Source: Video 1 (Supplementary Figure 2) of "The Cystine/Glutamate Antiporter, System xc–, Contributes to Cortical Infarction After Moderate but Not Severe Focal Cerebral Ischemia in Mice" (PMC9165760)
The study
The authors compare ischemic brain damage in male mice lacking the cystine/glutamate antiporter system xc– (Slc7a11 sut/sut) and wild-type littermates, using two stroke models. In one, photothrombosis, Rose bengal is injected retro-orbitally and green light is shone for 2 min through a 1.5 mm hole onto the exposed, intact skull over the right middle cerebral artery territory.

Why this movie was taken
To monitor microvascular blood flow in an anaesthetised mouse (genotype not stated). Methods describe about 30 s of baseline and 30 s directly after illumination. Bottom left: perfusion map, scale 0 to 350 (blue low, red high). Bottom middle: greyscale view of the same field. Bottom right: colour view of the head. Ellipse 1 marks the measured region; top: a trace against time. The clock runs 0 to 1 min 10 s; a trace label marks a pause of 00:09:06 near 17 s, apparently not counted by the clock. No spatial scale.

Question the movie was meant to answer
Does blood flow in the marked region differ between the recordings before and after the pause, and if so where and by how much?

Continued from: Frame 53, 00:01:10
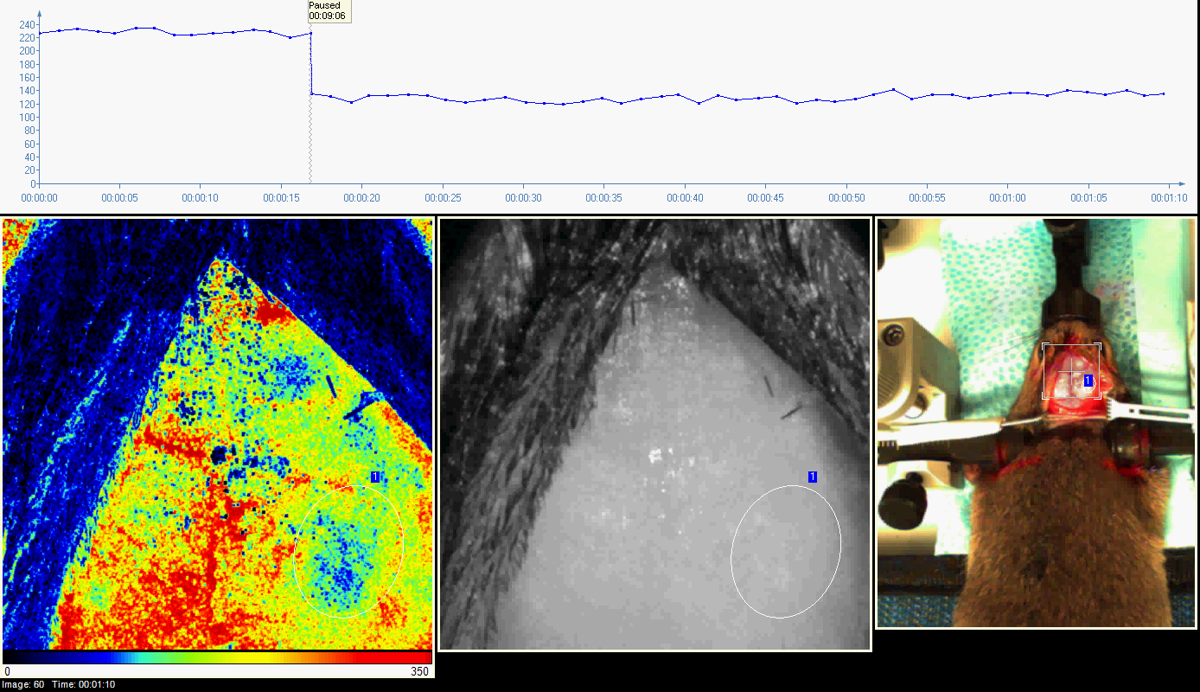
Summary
Pial arteries feed cortical capillaries, which drain through veins toward the midline sinus, and moving red cells set the relative perfusion reading. From 0 to 17 s, cortex in the ellipse is steadily supplied at about 228 (220 to 235), resembling the opposite hemisphere. Across the unrecorded pause, apparently 9 min 6 s, flow falls to about 135, and a low-flow core lies inside the ellipse. The core then stays fixed, so its microvessels are probably obstructed by platelet-rich clots, though clotting itself is not seen. From about 23 s a band of falling perfusion leaves the ellipse's edge and travels outward through the right hemisphere, reaching frontal cortex by 1 min 10 s. The midline vessels and posterior left cortex keep strong flow. The ellipse sags to about 124 near 36 s as the band leaves its rim, then returns to about 136 as the rim partly recovers. This pattern fits a spreading depolarization with arteriolar constriction, launched from the ischemic edge.

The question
Yes. Flow in the ellipse averages about 228 before the pause and about 130 afterwards, a loss of roughly 43%. The ranges do not overlap: the highest later reading, about 141, is far below the lowest earlier one, about 220. The loss is deepest in the core, at about 70 to 120 by the map scale. Outside the ellipse the deficit is not fixed: comparing 17 s with 36 s, 55 s and 1 min 10 s shows it expanding frontward and toward the midline, until about half the visible right hemisphere lies below 70% of baseline, against about a fifth at first. The ellipse average does not report this. The movie answers the before/after difference for this animal clearly, but cause and timing only partly, because illumination and onset are unrecorded and milder bilateral dimming means some loss may not be focal.

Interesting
First, the travelling hypoperfusion moves at a near-constant 1.3 to 1.5 ellipse lengths per minute, roughly 3 mm/min if the core is about as wide as the 1.5 mm hole. I am confident of the spread, which the left hemisphere and the baseline lack, and moderately confident that it is a spreading depolarization. This bears on the study: hippocampal slices from mice lacking system xc– depolarize later when deprived of oxygen (PMC10107724). Electrical or calcium imaging with continuous perfusion maps in both genotypes would test whether the antiporter changes when such waves start, or how often.

Second, cortex outside the ellipse, including parts of the left hemisphere, reads lower directly after the pause. A systemic pressure fall is possible, but the skull also looks paler in the colour view, so drying may contribute. I am confident of the dimming, not its cause; arterial pressure recording and light-only and dye-only controls would help.

Third, the ellipse's swings are larger after the pause. The slow part is mostly the rim falling and recovering as the wave passes; the quick dips are shared with the left hemisphere, which suggests breathing, pressure, movement or noise rather than local clots. Confidence is moderate; faster recording with pressure and breathing traces would separate these.

